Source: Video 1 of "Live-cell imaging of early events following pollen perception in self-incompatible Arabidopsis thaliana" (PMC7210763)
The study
The authors made Arabidopsis lines carrying the A. lyrata self-incompatibility genes SRK14 (stigma) and SCR14 (pollen), and film pollen and stigma cells on cut pistils kept alive under a confocal microscope.

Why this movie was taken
To follow both pollen types side by side on one stigma. Green: LifeAct-Venus, marking actin in the stigma papillae (Col-0/SRK14+Act:Venus). Red, left: C24/SCR14+RFP pollen, the incompatible type, put on first. Blue, right: C24/TURQ pollen, the compatible type, put on within 1 min. Single panel; each frame is a Z-projection of a confocal stack (1 µm steps), one every 2 min, clock 2 to 38 min after pollen deposition. The standard assay is at 21 °C and 45% humidity. Scale bar probably 50 µm, as in the matching figure; the value is missing from the caption available.

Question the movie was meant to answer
How do the two pollen types and the stigma cells they touch look and behave over time, and do they differ?

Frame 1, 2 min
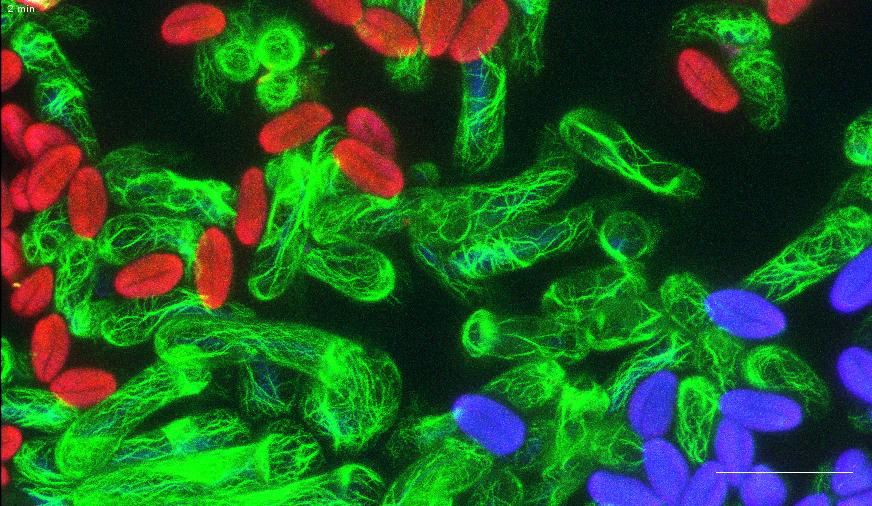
The stigma's papillae, single elongated cells that catch pollen, decide here which grains get water. Arabidopsis pollen arrives desiccated and dormant, and the stigma is dry, so a grain can rehydrate and germinate only if the papilla it touches releases water to it. In other work on Brassicaceae, accepted grains trigger actin rearrangement and secretion toward the contact site (PMC7210762). In rejection, SCR14 protein from the pollen coat binds SRK14 kinase in the papilla membrane, and the signalling that follows blocks these steps, so the grain stays dry. Both pollen types share the C24 background and one SRK14 stigma, so the main designed difference is SCR14, carried by the RFP grains and absent from the TURQ grains.

At 2 min the two populations look alike: RFP and TURQ grains are both narrow ellipsoids, several with a lengthwise furrow, the infolded shape of dry pollen. Any water uptake should show as rounding, most likely first in TURQ grains. LifeAct-Venus shows papillae full of fine, mostly lengthwise actin cables, the tracks for streaming and vesicle traffic, which suggests the cut pistil's cells are intact. Actin is already dense at a papilla end touching one RFP grain and along a papilla flank facing one TURQ grain. A bright contact at this stage is therefore a starting condition and not evidence of a response to either pollen type.

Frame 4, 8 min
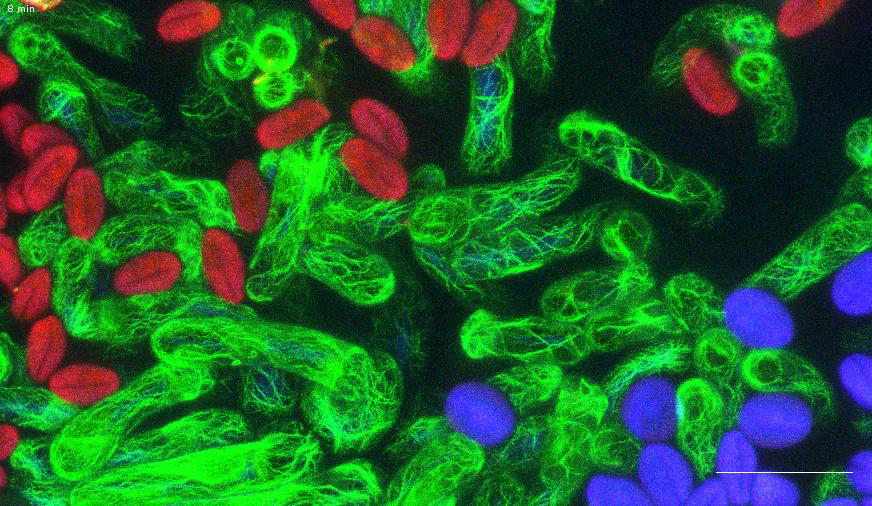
Papillae are now releasing water to the compatible pollen. The TURQ grains touching them swell from furrowed ellipsoids toward ovals or near-spheres, with length-to-width ratios falling from about 1.6–1.8 at 2 min to 1.15–1.4 at 8 min, and their furrows fade. The change is under way by 4 min, mostly done by 6 min in the quickest grains, and still progressing in others. Several TURQ grains in the cluster without obvious papilla contact stay narrow, so the water probably comes from the touched papilla rather than from humid air.

Most RFP grains keep their length-to-width ratio almost unchanged, as expected if SCR14–SRK14 signalling restrains water release. Two neighbouring ones do change: one widens by about a quarter, and the other has begun to shorten and broaden slightly. This could be limited water uptake or rolling, so rejection need not mean zero hydration.

At one contact, TURQ signal bulges against the papilla flank by 6 min and is still there at 8 min, probably because the swelling grain presses on or overlaps the flank. LifeAct-Venus on that flank was already bright at 2 min and hardly changes, so actin gathering is not shown to accompany this early hydration.

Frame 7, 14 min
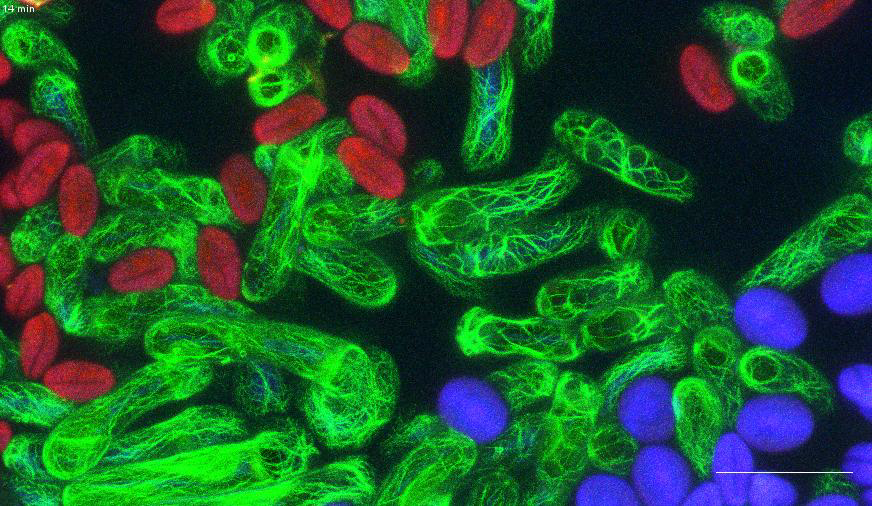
Hydration of the accepted pollen is passing from fast swelling to a slower phase. The touched TURQ grains, already oval or round at 8 min, gain only a little more width, probably because the rising turgor and stretched wall of each grain now oppose further water entry. Some clustered TURQ grains are still filling out, while others remain narrow or furrowed, so access to papilla water still seems to set each grain's timing.

Most RFP grains stay elongated with the same proportions as at 2 min, consistent with SCR14–SRK14 signalling continuing to restrict water release. The restriction looks incomplete in two neighbours. One has shortened and widened so that its length-to-width ratio has fallen from about 2.7 to 1.7, and the other has eased from 2.1 to 1.8 without becoming round. Slow, partial water entry would do this, although the first grain may also be rolling.

LifeAct-Venus stays bright on the papilla flank facing the round TURQ grain, much as it was before the grain swelled, and other TURQ contacts show no matching focus. The papilla end beside the slowly broadening RFP grain is also dense in actin, so bright actin does not mark acceptance here. Meanwhile, papillae without visible pollen contact rearrange straight cables into loops and crossing bundles. Actin is therefore remodelling anyway, and cable movement alone cannot be read as a pollen response.

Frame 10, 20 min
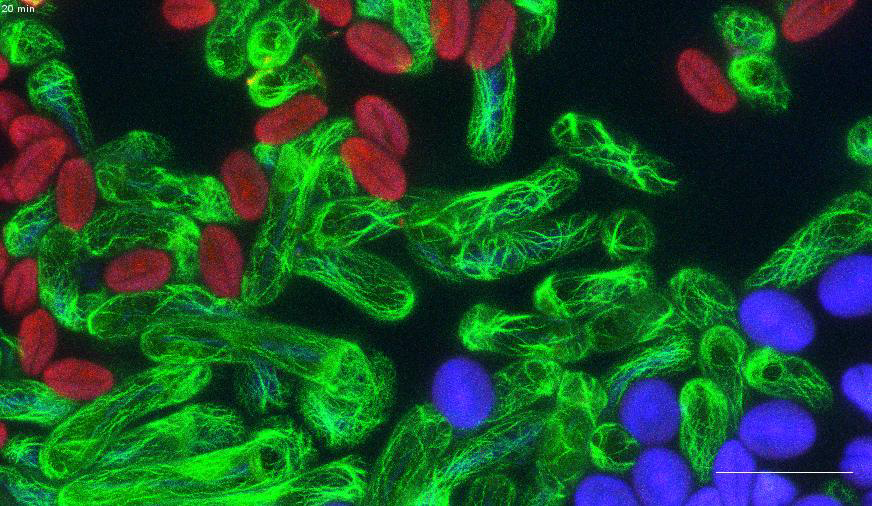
The accepted TURQ grains have reached a hydration plateau: touched grains stay smooth and oval to round with little further swelling, and none shows a pollen tube yet. Any preparation for germination is therefore internal and unseen. The isolated TURQ grain turns its long axis without clearly enlarging. The papillae beneath it shift at the same time, so it is probably being pivoted on its contact rather than taking up a new burst of water.

Most RFP grains remain narrow, several still furrowed, so the restriction on water has held for them through 20 min. One of the two broadened grains stays broad without gaining more width, while its neighbour keeps easing slowly, to a length-to-width ratio near 1.8. That is still far from the 1.1–1.4 of touched TURQ grains.

Papillae without visible pollen contact keep rebuilding their actin: one forms a loop near its end at 16 min that gives way to long bundles by 20 min. Several papillae also shift or tilt separately, perhaps through turgor changes or settling of the cut pistil. The LifeAct-Venus-bright flank facing a TURQ grain now stands out less from the rest of that papilla's outline. It was bright before this grain swelled and fades after swelling ended, so its actin does not follow water uptake in time.

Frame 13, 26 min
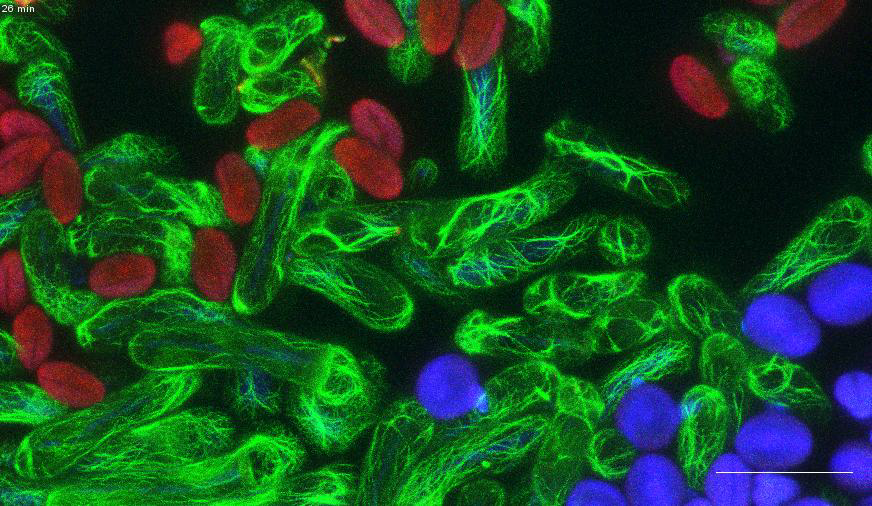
Compatible pollen is now germinating. The isolated TURQ grain has a small bump on the side facing the neighbouring papilla at 22 min, which becomes a bright, blunt projection by 24–26 min; the grain's body barely changes, so this is local outgrowth rather than more swelling. A round TURQ grain in the cluster also pushes a small point against its papilla at 22 min, and by 26 min a short curved strand of TURQ signal extends from it across the papilla's end, the start of a pollen tube. Two more hydrated grains show low bumps facing papillae by 26 min. Germination thus begins within a few minutes in several touched grains, after their swelling has stopped. A separate TURQ spot appears by 26 min between the round grain and a second papilla, but its origin is unclear.

The outgrowths mix TURQ and LifeAct-Venus signal. Stigma actin may gather where the tube presses on the papilla wall, as reported for compatible contacts (PMC7210762), though overlap of the two cells in projection remains possible.

RFP grains show no comparable projection, consistent with SCR14–SRK14 signalling keeping them too dry to germinate. One tips onto its end by 24 min and exposes a lobed, infolded outline, so it has not filled out. The grain that has been slowly broadening continues to do so but forms no tube. Papillae without visible pollen contact still remodel actin, one losing its end loop by 26 min.

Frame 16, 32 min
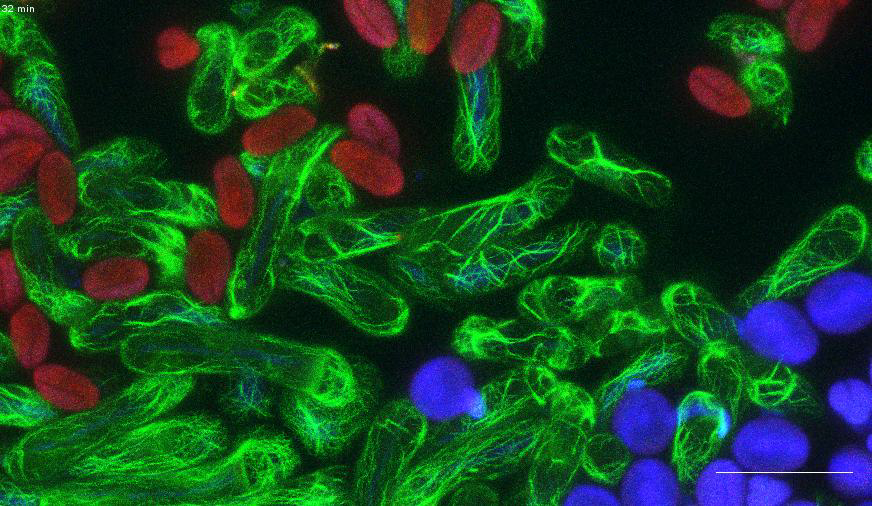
A compatible pollen tube is now invading a papilla. The strand seen at 26 min lengthens: TURQ signal crosses the papilla near its tip by 28 min, reaches the far flank by 30 min and turns down that flank by 32 min. In other work, compatible tubes grow between the two layers of the papilla wall (PMC7462616), which would explain why this one follows the cell's contour.

LifeAct-Venus on the far flank brightens strongly as the tube's leading end arrives, from ordinary levels at 26 min to among the brightest in that papilla at 30–32 min, while the trailing stretch shows less. TURQ grains away from papillae give only weak signal in the Venus channel, so bleed-through is too small to explain this. Papilla actin is probably gathering where the tip presses, although cytoplasm squeezed against the flank would look similar.

Germination is asynchronous. The isolated grain's projection enlarges only slowly. A grain farther along the cluster extends its bump toward a papilla, and by 32 min faint TURQ signal continues from it behind that papilla's actin, so this tube has probably begun to invade too. RFP grains remain without tubes, so rejection still holds.

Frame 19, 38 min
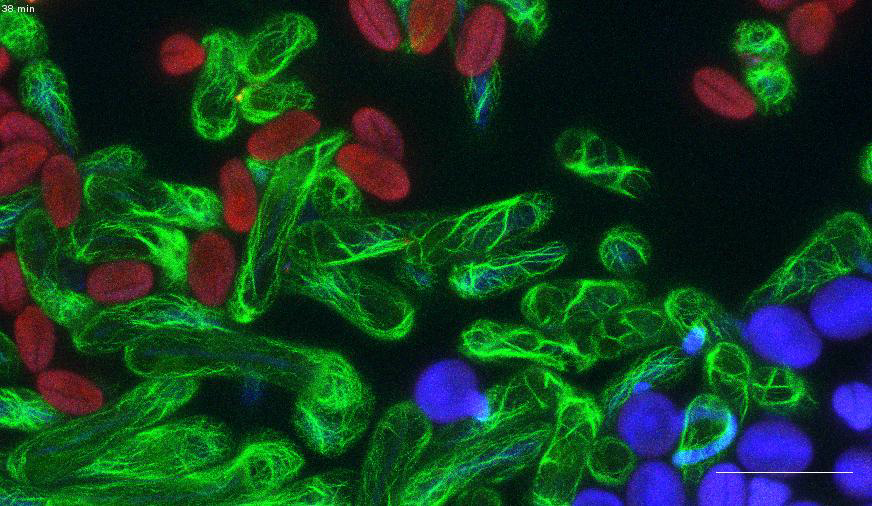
The compatible tube keeps growing through the papilla, but it wraps around the cell instead of heading straight for the base. By 34 min its tip bends inward from the far flank, and by 38 min TURQ signal crosses the cell's other face, lower down, back to the flank facing the parent grain. In projection this is close to one turn, at roughly 3–4 µm per minute if the scale bar is 50 µm. It fits growth guided within the curved wall. LifeAct-Venus is now raised along the flank behind the tip as well, so any actin response is no longer confined to the tip.

A second tube has crossed another papilla. Faint TURQ signal leads from the projection of a neighbouring hydrated grain, behind the papilla's actin, to a spot on its opposite edge that appears faintly at 34 min, is bright at 36 min and enlarges by 38 min. That grain is therefore the probable parent, with the middle of the tube hidden by the papilla. The isolated grain's projection stays short, so breaking out does not guarantee fast invasion.

RFP grains remain tubeless and mostly elongated. The one that broadened slowly has gone from a length-to-width ratio of about 2.1 to 1.6 since 2 min, still short of touched TURQ grains; its neighbour, broad at 14 min, is narrowing again. At least one TURQ grain without obvious papilla contact also stays deeply furrowed. Through 38 min, SCR14-carrying pollen is thus held before full hydration, while touched compatible grains differ mainly in germination timing.

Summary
Dry Arabidopsis pollen depends on water released by the stigma papilla it touches. From other work, SCR14 on the grain activates SRK14 in the papilla, and the signalling blocks that release. At 2 min both pollen types were narrow, several with a furrow. Touched compatible TURQ grains swelled mostly between 2 and 8 min, from length-to-width ratios of about 1.6–1.8 to 1.15–1.4, and then stayed near a plateau, while some clustered grains lagged. Most SCR14/RFP grains kept their shape. Two neighbours broadened, one slowly through 38 min (2.1 to 1.6) and one by 14 min before narrowing again.

Germination followed in several TURQ grains. Outgrowths appeared on the isolated grain and on a clustered grain at 22 min. The clustered grain's tube entered its papilla at 26–28 min and made close to one turn around it by 38 min. A second tube, probably from a neighbouring grain, passed behind another papilla and emerged on its far side at 34–36 min. LifeAct-Venus brightened where the first tube's tip reached the papilla flank, beyond what channel bleed-through would give. Elsewhere papillae rebuilt actin loops and bundles without visible pollen contact.

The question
The two pollen types clearly differ. Touched TURQ grains became oval to round by 8–14 min and several germinated from 22 min, whereas RFP grains remained mostly elongated and produced no visible tubes. For pollen behaviour on this stigma the answer is clear, and it fits SCR14–SRK14 blocking full hydration, though one stigma without an SRK14-free control cannot prove the cause.

For the papillae the answer is partial. Actin brightened with tube arrival at a compatible contact, and no RFP grain made a tube with which to compare it. Early actin focusing is not supported: the bright flank beside one TURQ grain was present at 2 min, before swelling, and a papilla end beside an RFP grain was also dense in actin. Contacts are partly hidden in projection and background actin remodelling is strong.

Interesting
First, the compatible tube wrapped around its papilla. In other work most tubes run straight on young Col-0 papillae, about 30% make a half-turn and 10% one turn, and coiling rises on older papillae or without KATANIN, along with altered microtubules and wall mechanics (PMC7462616). This papilla may simply be one of the minority, or an older cell with a softer wall. I am confident of the curved path but not its cause. Three-dimensional tracking of many tubes on papillae of known age, on intact and cut pistils and with microtubule markers, would test this.

Second, one RFP grain rounded slowly for 36 min, beside an actin-dense papilla end, without germinating. Rejection may slow water entry instead of stopping it, and this grain may receive a little more. My confidence in the shape change is good, since length fell steadily as width rose and rolling alone should not do that, but tilting remains possible. The other broadened grain is less certain, because it narrowed again. Grain volumes from the stacks, compared with SRK14-free stigmas and a humidity control, would separate these possibilities.

Third, papillae without visible pollen contact replaced fine actin meshes with loops and thicker bundles. This could be normal turnover, a response to cutting or imaging, or a signal from neighbouring cells. I am fairly sure of the change but unsure of its trigger. Unpollinated pistils filmed at different laser doses and times after cutting would distinguish these.

